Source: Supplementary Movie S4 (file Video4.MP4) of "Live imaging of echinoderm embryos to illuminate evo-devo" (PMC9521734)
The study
The authors adapt labelling, mounting and long-term live imaging methods to early embryos of several echinoderm species, so that cell shape and cell contacts can be compared between species.

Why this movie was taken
It is an example for the bat star Patiria miniata, with no experimental perturbation. Immature oocytes were injected with mRNAs, incubated overnight, then activated and fertilised. HRAS-GFP (green) marks cell membranes; H2B-RFP (magenta) marks chromatin. The embryo is held in a sealed seawater chamber without gel and imaged by confocal microscopy (20x, about 16 °C). Single panel, animal view; the paper says the polar bodies are visible in the centre. The clock runs from 0:00 to 9:54 h, about 6 min per frame. Scale bar 20 µm.

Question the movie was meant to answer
How do the number, shape, contacts and arrangement of the cells change during early development, and can individual cells be followed?

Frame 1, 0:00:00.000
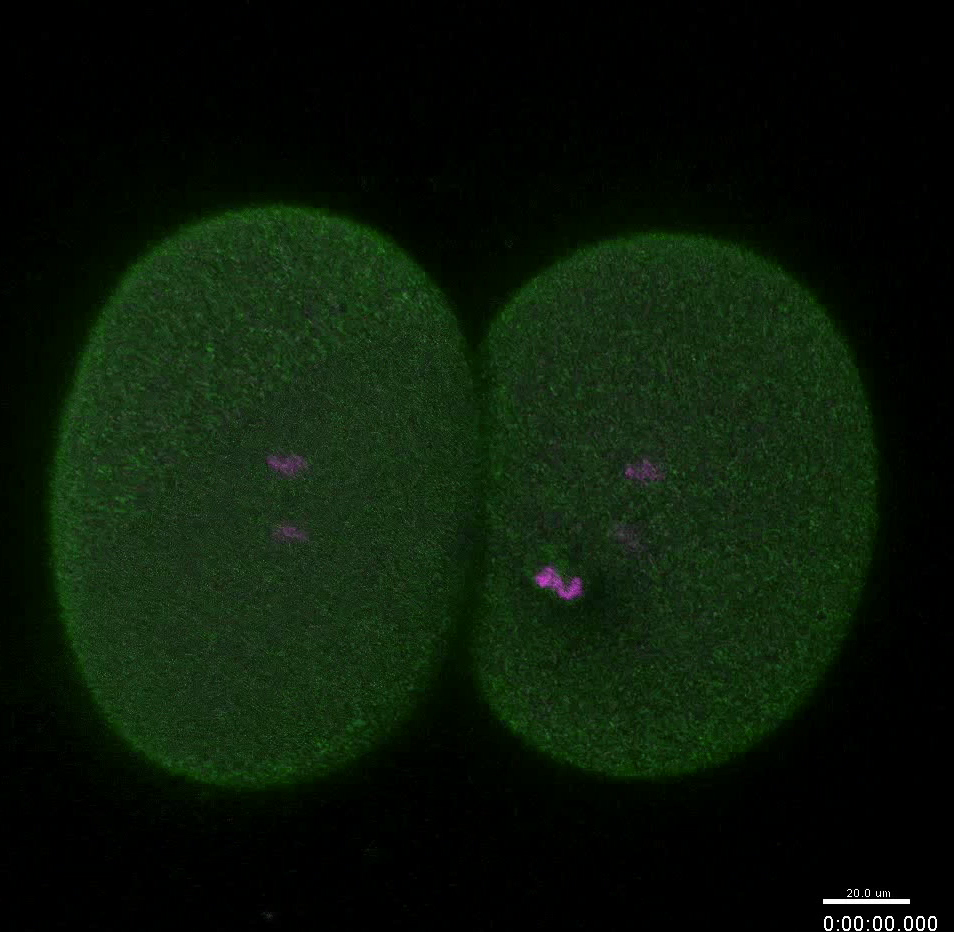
This is a bat star embryo seen from its animal pole, early in cleavage, when the large egg is partitioned into smaller cells with little or no overall growth. Maternal stores drive these rapid divisions. The spindle of each blastomere sets where its furrow will cut, and adhesion between daughters, with confinement by the fertilisation envelope (not labelled here), shapes how they pack. In other sea star studies, early blastomeres are loosely attached and later close up into a hollow epithelial blastula. HRAS-GFP should report cell outlines and contacts, and H2B-RFP the chromosomes, so the movie can test whether cells can be counted and followed through this transition.

The embryo is now at the two-cell stage, entering second cleavage. Both blastomeres are in anaphase together: each has two parallel chromatin plates about 15 µm apart, and neither shows a furrow yet. The sisters therefore still share a synchronous cell cycle. Both spindles lie along their cell's long axis, parallel to the first cleavage plane, which predicts four cells side by side around the animal pole. The blastomeres stay rounded, with a deep cleft between them, suggesting weak adhesion. The bright, compact chromatin beside their contact is probably polar-body DNA, a product of meiosis outside the dividing lineage that marks the animal pole.

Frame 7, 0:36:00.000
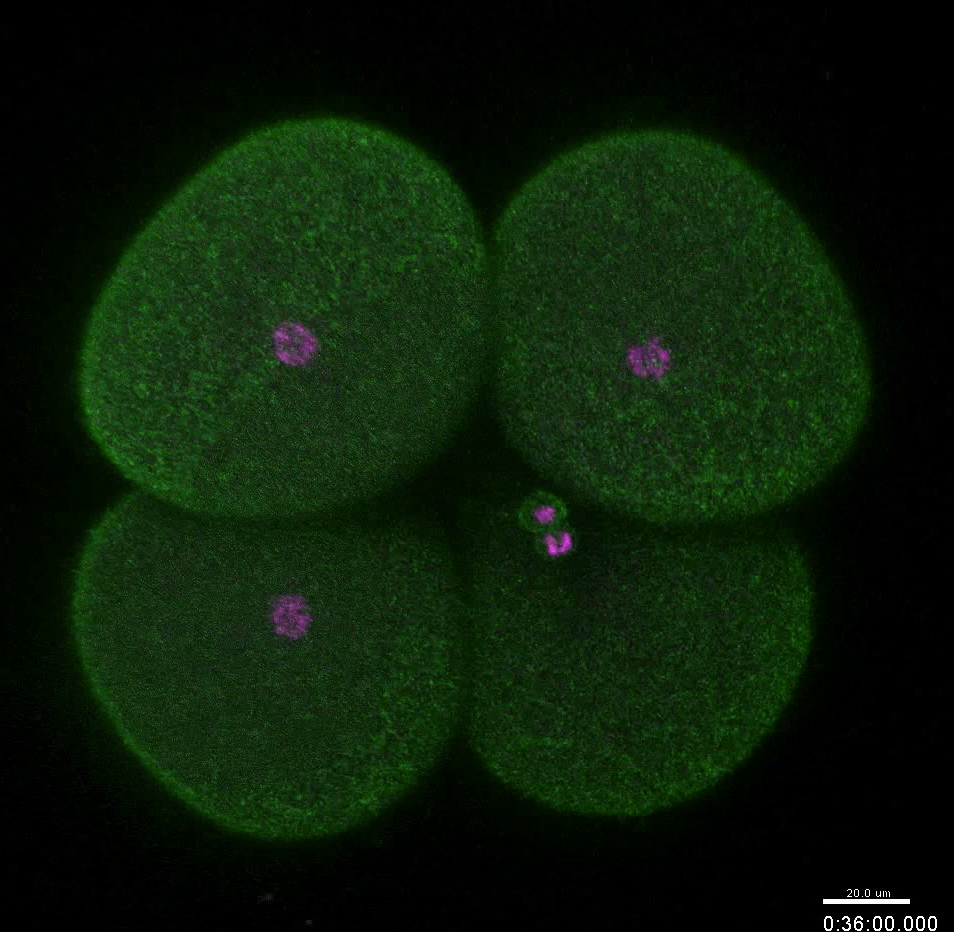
The embryo has completed second cleavage, passed through a short interphase and is already entering the next mitosis. The blastomere bearing the polar bodies furrowed visibly by 6 min, with HRAS-GFP concentrated along its furrow; by 12 min both sisters had divided, so synchrony is close but perhaps not exact. The four cells lie around the animal pole, as the spindles predicted.

H2B-RFP follows the cycle: compact anaphase chromatin decondenses, and the rebuilt nuclei swell to about 11 µm by 30 min, probably through nuclear import. At 36 min, chromatin in the three visible nuclei has become coarse and clumped, indicating prophase. The fourth nucleus, in the blastomere beneath the polar bodies, is probably too deep for this view, which merges only part of the embryo's depth. Such a short interphase fits cleavage driven by maternal stores.

The daughters stay rounded, with a gap where they meet, so adhesion still looks weak. HRAS-GFP now outlines small membranes around the bright chromatin, supporting its identity as polar bodies; their DNA remains condensed throughout, outside the blastomere cycle.

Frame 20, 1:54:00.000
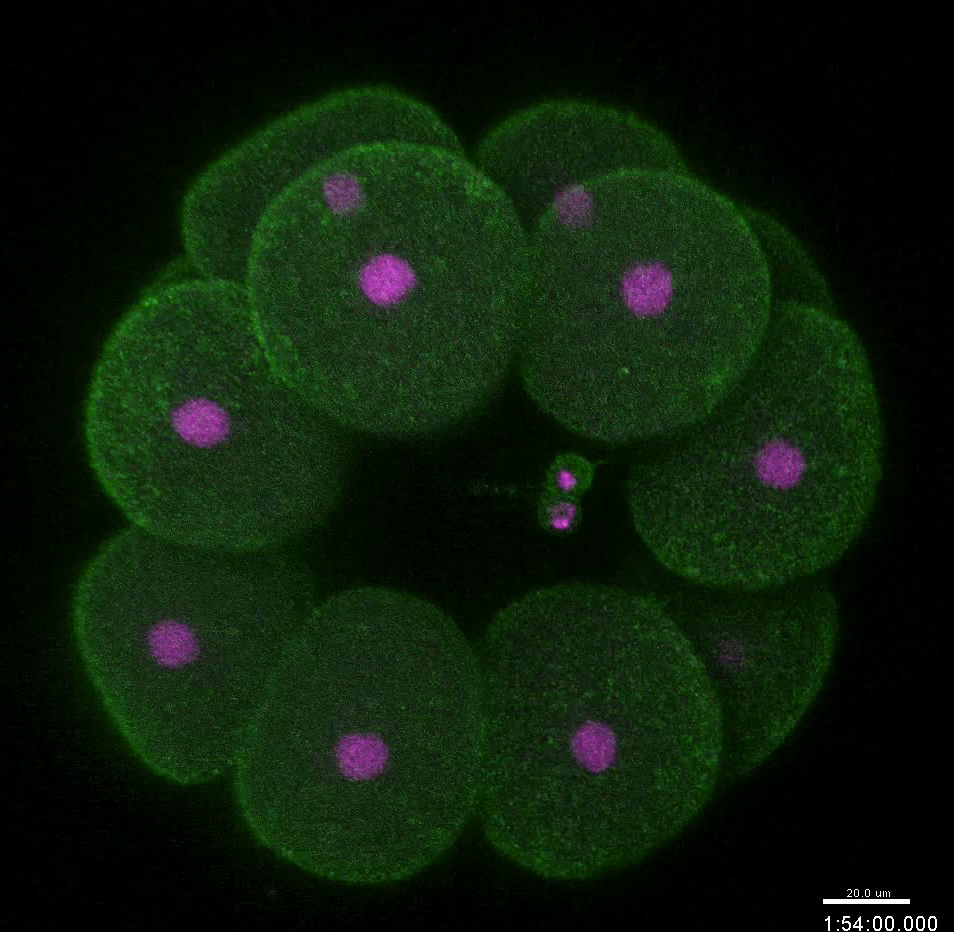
The embryo has passed through two more near-synchronous cleavages, switching division axis each time. Third cleavage is in anaphase by 48 min, the sister chromatin sets overlapping at different depths, so the spindles lie along the animal-vegetal axis; by 1:00 each blastomere has an animal daughter above a vegetal one. By 1:30 all four animal cells are again in anaphase, now with spindles in the plane of the animal tier, and by 1:42 each has split into side-by-side daughters. A deeper vegetal nucleus also shows condensed chromatin at 1:30, so the tiers are still roughly in step. Anaphases about 42 to 48 min apart fit a clock run by maternal stores.

At 1:54 the embryo is probably at 16 cells: an uneven animal ring of eight, with vegetal cells partly visible beneath. Nuclei have swollen into interphase. The cells remain rounded with small contacts, so the ring has opened around the polar bodies, leaving a central space probably continuous with the future blastocoel.

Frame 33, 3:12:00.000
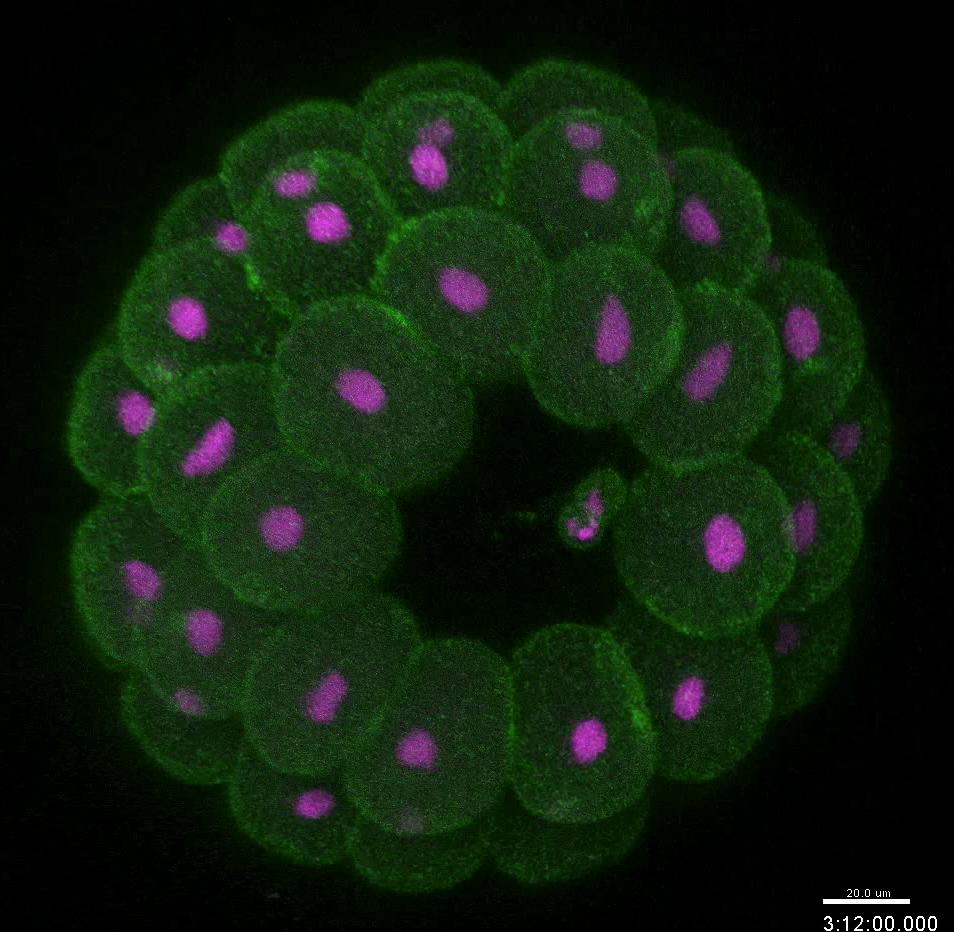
The embryo completes two more rounds of cleavage while staying about 185 to 190 µm across, so its cytoplasm is divided without growth. Blastomeres reach metaphase around 2:06 and again around 2:48, and both times the daughters are separating 12 min later. A roughly 42 min cycle has therefore not slowed, consistent with a maternal clock. Visible cells remain nearly in step, so the total has probably gone from 16 to 32 to 64, though deeper cells cannot be counted.

The fifth cleavage mostly places one daughter nearer the animal pole and one farther out, and the polar opening drops from about 2,100 to 1,300 µm² as they separate. The sixth mostly splits polar cells side by side around the ring, and the opening widens again, to about 1,800 µm² by 3:12. Spindle axis therefore seems to decide whether a division narrows the opening or enlarges its rim, while the alternation spreads cells over a hollow shell. At 3:12 nuclei are re-expanding, many still oval, probably soon after telophase.

HRAS-GFP brightens along some contacts, but cells remain rounded, so the epithelium has not sealed. The polar bodies now share one apparent outline, through fusion or overlap, and lie against a blastomere.

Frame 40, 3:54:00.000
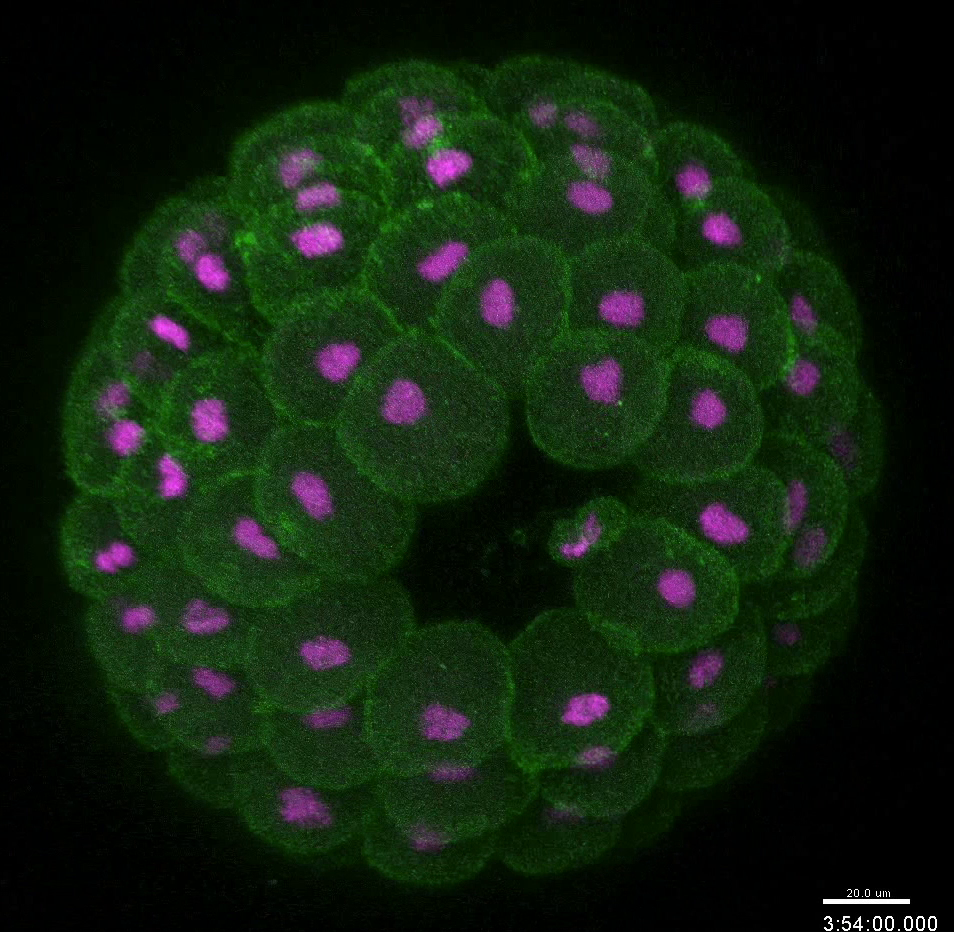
The embryo completes a seventh near-synchronous cleavage, probably going from about 64 to 128 cells, again without growth. Nuclei swell until at least 3:24, chromosomes reach metaphase by 3:36, most visible cells are in anaphase at 3:42, and daughters are separating at 3:48. Metaphases are now about 48 minutes apart, against 42 before; with six-minute sampling, that is no clear slowing of the maternal clock. Synchrony is slightly loose: the blastomere beside the polar bodies is already cleaved at 3:42, ahead of several neighbours.

The opening widens slightly in interphase, to about 2,000 µm² by 3:24, then halves to about 1,000 µm² by 3:54, with most of that fall in the six minutes when daughters separate. Around the rim, many spindles now point toward the pole or tilt in depth, so one daughter lies nearer the pole and its sister farther out or deeper, and the inner daughters bulge inward. That narrowing therefore probably comes from oriented division and packing, without needing active migration. At 3:54 compact chromatin is beginning to re-expand in telophase. The polar-side cells remain rounded and the opening persists, so the epithelium is not yet sealed.

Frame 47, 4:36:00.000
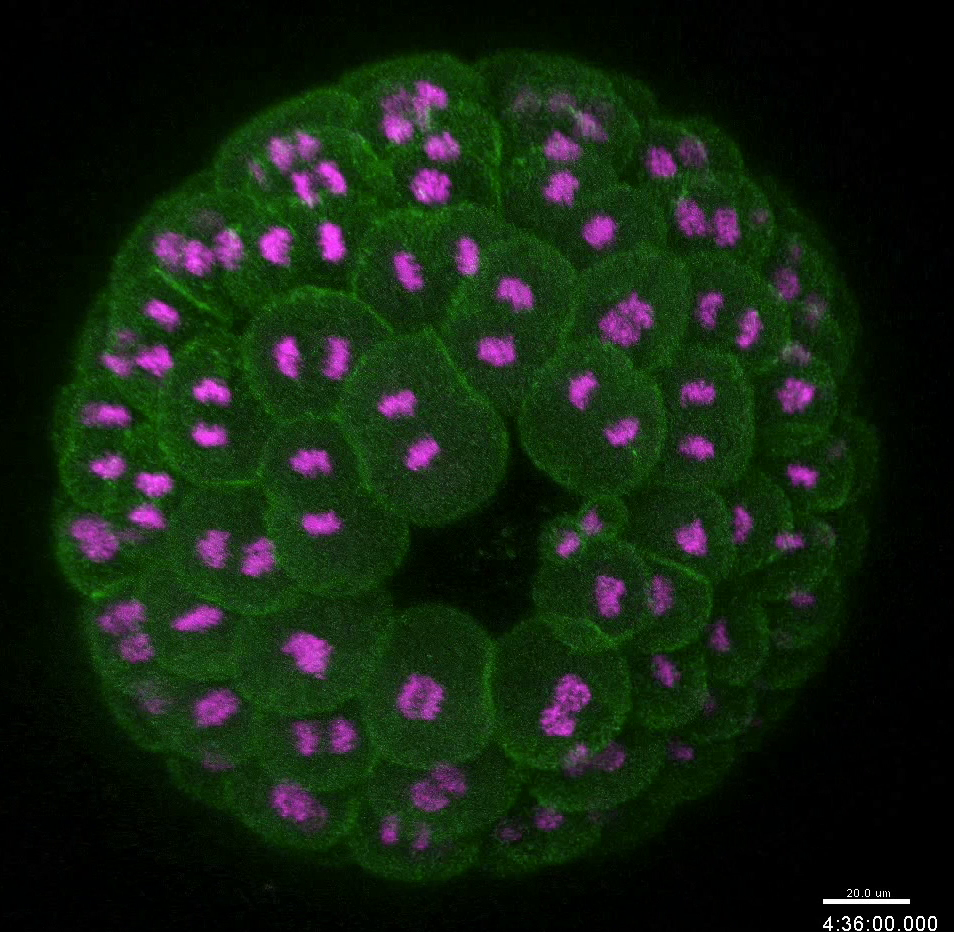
The embryo prepares its eighth near-synchronous cleavage, heading from about 128 toward 256 cells. Nuclei swell until about 4:18, chromosomes are condensed in many cells by 4:24, metaphase plates are widespread at 4:30, and most visible cells are in anaphase at 4:36. Metaphases are now about 54 minutes apart, after 42 and 48, so the maternal clock is probably starting to slow. Synchrony is also looser: cells on the polar-body side are already separating while some elsewhere on the rim are still in metaphase or early anaphase.

Contacts now change with the cycle. In interphase, neighbours press into straighter, HRAS-GFP-bright borders, then lose some of that brightness as they divide, suggesting that adhesion or cortical tension is cell-cycle dependent. The opening follows the same rhythm: it re-widens from about 1,000 to 1,300 µm² by 4:18, then falls to about 600 µm² by 4:36 as rim cells round, elongate and lean inward. Cells pressing sideways against their neighbours probably draw the rim back in interphase.

Several nuclei elongate along the later spindle axis, perhaps because centrosomes have already separated. Most spindles lie within the shell, adding cells to one layer. The polar bodies again show two lobes, favouring overlap over fusion.

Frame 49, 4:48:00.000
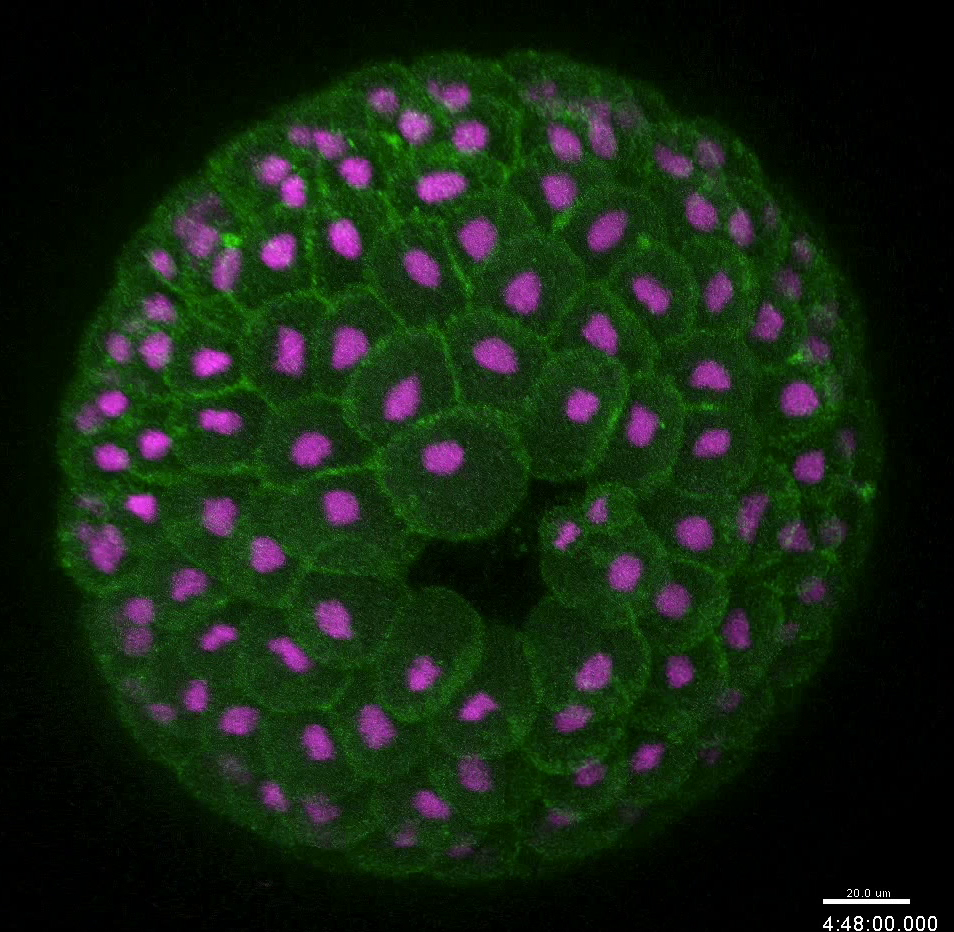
The embryo completes its eighth cleavage, probably reaching about 256 cells. Most blastomeres pass from anaphase to separated daughters within six minutes, and by 4:48 their H2B-RFP-labelled chromatin is swelling into small oval or angular nuclei, consistent with decondensation and nuclear-envelope reassembly after telophase. The looser synchrony persists: nuclei beside the polar bodies are already rounded, while several across the opening remain narrow and compact.

As cells leave mitosis, neighbours press together again and HRAS-GFP brightens along their borders, especially away from the pole. This repeats the earlier cycle-linked change in contacts, probably through renewed adhesion or cortical relaxation. The smaller daughters also smooth the embryo's outline.

The opening halves again, from about 600 to 300 µm², all of it by 4:42, and unevenly. One large rim cell divides toward the pole, and its rounded inner daughter bulges into the space; on the opposite rim, a division leaves a notch between neighbours. This supports narrowing by oriented division and packing, but the epithelium remains unsealed.

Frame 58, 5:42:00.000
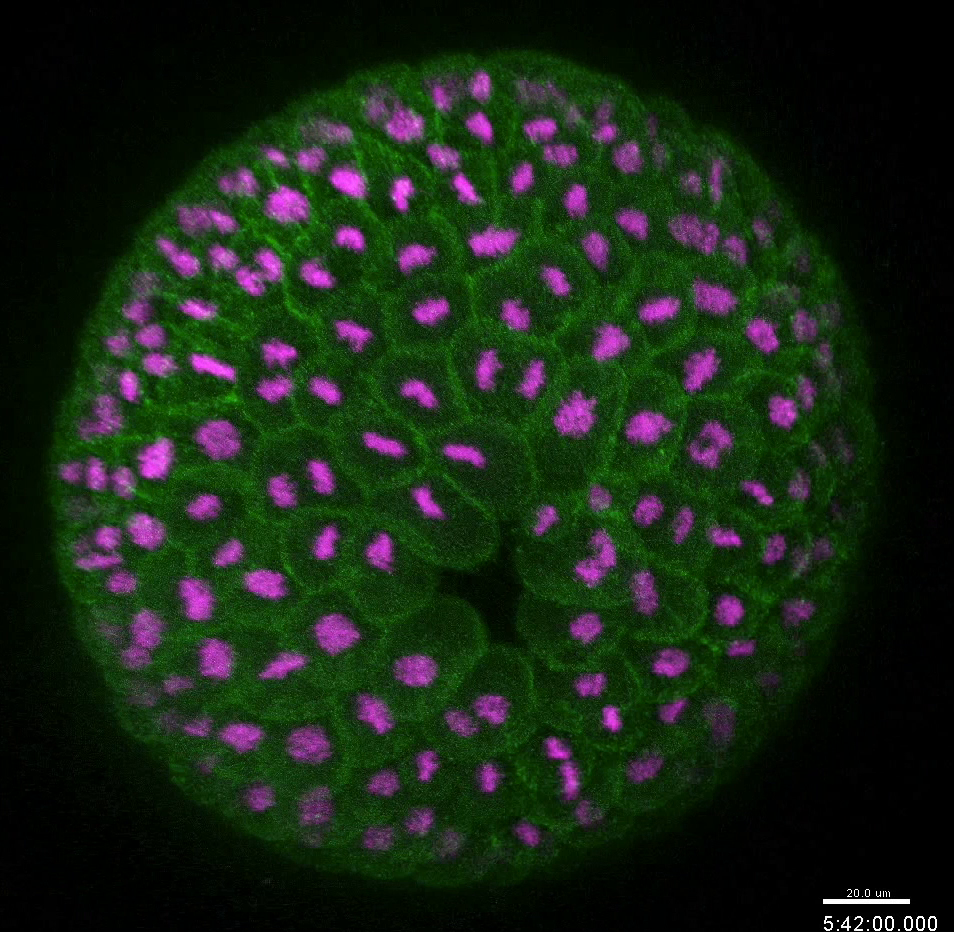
The embryo enters its ninth cleavage, heading from about 256 toward 512 cells, and its cell cycle is now clearly lengthening and desynchronising. Nuclei swell until at least 5:12, and metaphase plates become common around 5:36, roughly 66 minutes after the last peak against 54 before. At 5:42 neighbouring cells range from early chromosome condensation to separated daughters. In many embryos, a rising nuclear-to-cytoplasmic ratio slows cleavage by depleting maternal factors. That probably applies here: two large cells on the rim opposite the polar bodies condense early, by 5:24, and are in anaphase at 5:36, although some smaller cells on one flank of the polar bodies are also early, and cells on their other flank lag.

HRAS-GFP-rich contacts straighten in interphase and fade in mitosis, as before. The opening widens in interphase, from about 300 to nearly 600 µm² by 5:18, as rim cells draw back, then shrinks below 200 µm² by 5:42 as the large rim cell divides and its inner daughter extends into the space. Each mitosis therefore narrows the pole and each interphase gives part of that back, so closure is stepwise and still incomplete.

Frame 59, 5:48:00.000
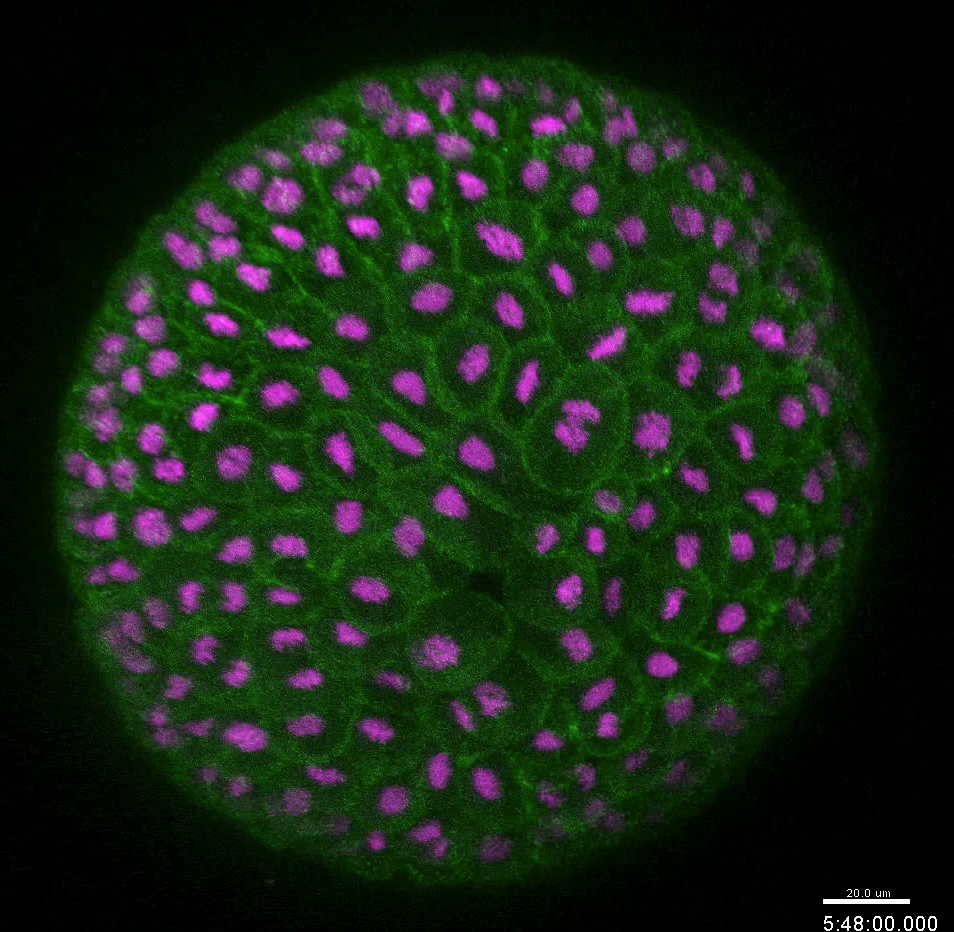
The ninth cleavage finishes in many cells while others are still in mitosis, so synchrony keeps loosening. Several blastomeres bordering the opening leave anaphase: their H2B-RFP-labelled plates broaden into oval nuclei, consistent with telophase decondensation. Beyond the rim on one flank of the polar bodies, chromosomes still form metaphase plates or have only now split into facing anaphase sets, so this region is late as a group. Two large cells near the pole still hold broad, condensed chromatin.

The opening shrinks sharply, from a gap roughly 11 by 16 µm to a few square micrometres. The bulging daughter on one rim flattens against its neighbours, probably as its cortex relaxes and adhesion recovers after mitosis. A large rim cell also advances, its condensed chromosomes shifting about 7 µm poleward before it visibly divides. Oriented division therefore cannot explain all of the closure; cell rounding, spreading or pushing by neighbours probably contributes. Cells overlap in this depth-merged view, so bulging cell bodies could hide a remaining gap beneath them. The pole looks almost closed, but borders do not yet meet in a continuous seam.

